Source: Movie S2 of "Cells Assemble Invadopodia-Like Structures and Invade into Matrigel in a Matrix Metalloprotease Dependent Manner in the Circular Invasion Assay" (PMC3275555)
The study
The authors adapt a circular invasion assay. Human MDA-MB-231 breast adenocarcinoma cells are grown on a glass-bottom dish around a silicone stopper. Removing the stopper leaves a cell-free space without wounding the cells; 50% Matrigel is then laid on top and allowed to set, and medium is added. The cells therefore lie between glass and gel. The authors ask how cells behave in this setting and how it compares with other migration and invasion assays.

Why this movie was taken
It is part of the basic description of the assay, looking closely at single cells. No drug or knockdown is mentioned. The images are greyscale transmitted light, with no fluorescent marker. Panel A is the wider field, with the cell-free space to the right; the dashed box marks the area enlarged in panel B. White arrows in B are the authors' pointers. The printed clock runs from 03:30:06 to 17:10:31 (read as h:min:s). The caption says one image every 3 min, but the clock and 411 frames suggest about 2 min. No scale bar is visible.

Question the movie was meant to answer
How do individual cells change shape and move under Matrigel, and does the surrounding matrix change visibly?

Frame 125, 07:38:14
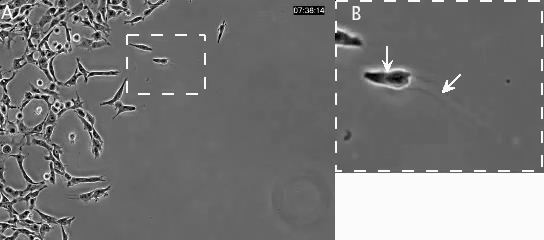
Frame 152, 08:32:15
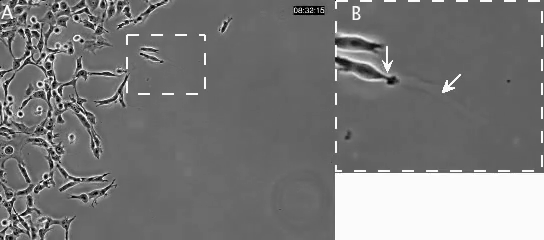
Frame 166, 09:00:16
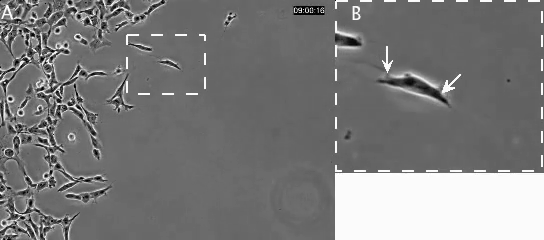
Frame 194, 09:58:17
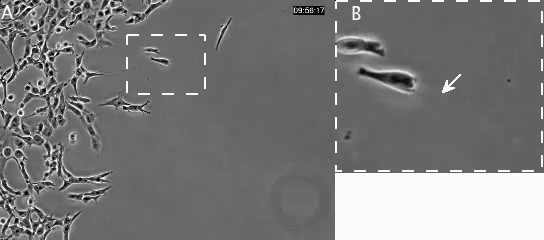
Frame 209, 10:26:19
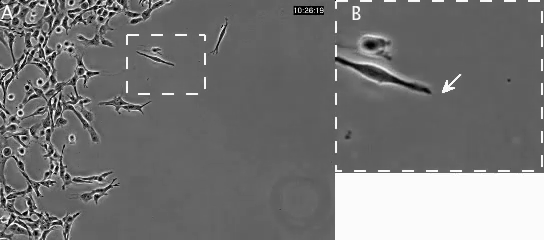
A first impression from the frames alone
The two prongs of the later forked front seem to match the two track edges left hours before. Seen: at about 07:46-08:34 (frames 129-153) the vacated gel carries an upper line that ends before the diagonal arrow and a lower line that continues past it. From about 11:18 (frame 235) and at 12:08 (frame 260) the lead cell forks: one prong runs flatter and ends close to where the upper line had ended, while the other follows the lower line into the gap. The flatter prong shrinks and regrows near the same place (frames 246-280). The notes describe two routes being tested but do not link them to the older lines. Inference: each wall of the passage may act as a separate rail for a protrusion, and the rail that ends abruptly loses. That would make the fork a readout of gel history, not free exploration.

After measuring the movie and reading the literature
A cell's side-prong keeps reusing one spot
One breast cancer cell squeezing between glass and gel pushed out a side-prong at the same spot five times, near an old edge of the passage it had opened, but the prong did not run along that edge and similar forks form where no older track is visible.

Limits first: one cell, one site, no gel label, and the cause cannot be tested from these movies. The two tests that could be run on the rail idea, overlay and a second fork, came out against it.

When the lead cell backs away in frames 123-157, two dark lines remain in the gel. The lower continues past the diagonal arrow. The upper is mostly new: contrast -2 to -3 before frame 95, about -10 in frames 124-155. In between, the cell's broad front lay there, so the front probably made it (inference). The line fades out beside the drawn arrow, which hides the gel beyond.

Later the front forks. Five long upper prongs appear, in frames 233-237, 252-257, 259-263, 270-273 and 277-279. All five use one spot, while three other upper-side buds stay short. In the first four the prong's row varies by 0.16 px sd. This repeat is the solid part, and it speaks against wholly free exploration. The prongs also alternate: the upper is briefly the main front twice.

The match to the lines is loose. The upper prong lies 5.3 px from its line at the base and 1.7 px at the tip; the lower prong lies 1.2-3.0 px from its line, both on the inner side. Prongs are 2-3 px wide; a pixel is about 0.7 um. The upper prong is flat, the line slopes about 11 degrees. A random upper-side prong would end this near the line's row about a third of the time. A rear fork in the same cell does not match the rear lines.

Forks also form where no older track is visible, in 3 of 3 places examined: this cell at frame 20, the follower cell, and chain tips in Movie S1. They are wider forks, so they show that forking needs no old line but are not matched controls. The paper shows the tunnels and branching pseudopods and links forks to matrix barriers.

I favour an ordinary alternating fork inside a self-made passage, about 60%. Re-entry of a spot made by the first prong is next, about 22%; old walls as rails about 13%. Path memory and seesawing arms are known in other settings. What remains new is small: one cell reusing one spot five times. Imaging fluorescent gel through several prong cycles in many cells would separate the readings.

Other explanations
1. Short-lived memory of the first prong itself (about 22%): an adhesion, pit or remnant is re-entered within roughly 4-17 frames. For: the same row each time. Uncertain: no separate groove at the prong row in frames 300-333, but the upper line at x=427 is then at row 81-83 against 80.8 before and 84.9 for the prong, and at x=433 a dark trace is at row 90, so the edge had been reshaped and a groove could have merged with it.
2. Each old wall as a rail, as proposed (about 13%). For: tip within 1.7 px of the line; each prong is just inside its nearest line; phase halo and half a prong width could explain about 2 px (inference). Against: base offset 3.4-5.3 px; about 11 deg difference in slope; rear-fork test negative; upper prong below threshold from frames 122 to 233 although the cell covered the place repeatedly.
3. Artefact (about 5%): drift corrected, no repeated frames. The arrow hides x>440, so the line's end and some tips are uncertain.
4. Losing rail: untested. One final outcome in one cell; the upper prong was the main front twice before losing.

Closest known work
Nearest opened: PMC8257581 (keyword passages): cells leave long-lived footprints that guide their later path. Same: spatial memory of visited ground. Differs: micropatterned surfaces, whole-cell turning, no prongs or gel walls.
PMC12757058 (keyword passages): arms of branched cells compete with seesaw oscillations. Same: alternating prongs. Differs: printed networks, macrophages and endothelial cells.
PMC5893312 (keyword passages): dynamic branched protrusions of cancer cells in 3D collagen; no gel-history test.
PMC3275555 (source, part read): same cell, micro-tunnels, forking fronts.
Search abstracts only, not opened: PMC9110550 (collagen channels guide invasion), PMC6175826 (matrix plasticity opens channels).
Left as new: only that one cell's prong reused one spot in 5 of 5 long extensions in a passage it had modified; no cause shown. Six literature searches found no closer match, which is a limited search.

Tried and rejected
Drift as the cause of the match: correcting it makes the upper match worse by about 1 px. Upper line equally strong before the front arrived: rejected, though a weak trace of -2 to -3 was there. Rear fork of frames 181-183 as a second example: does not match the rear lines. Separate prong groove in frames 300-333: not seen, but not decisive because the edge had been reshaped. Following the upper line through frames 158-232: not possible under the cell and halo; frames 193-199 give weak traces affected by the halo. Fork angles in other cells: coarse masks, approximate.

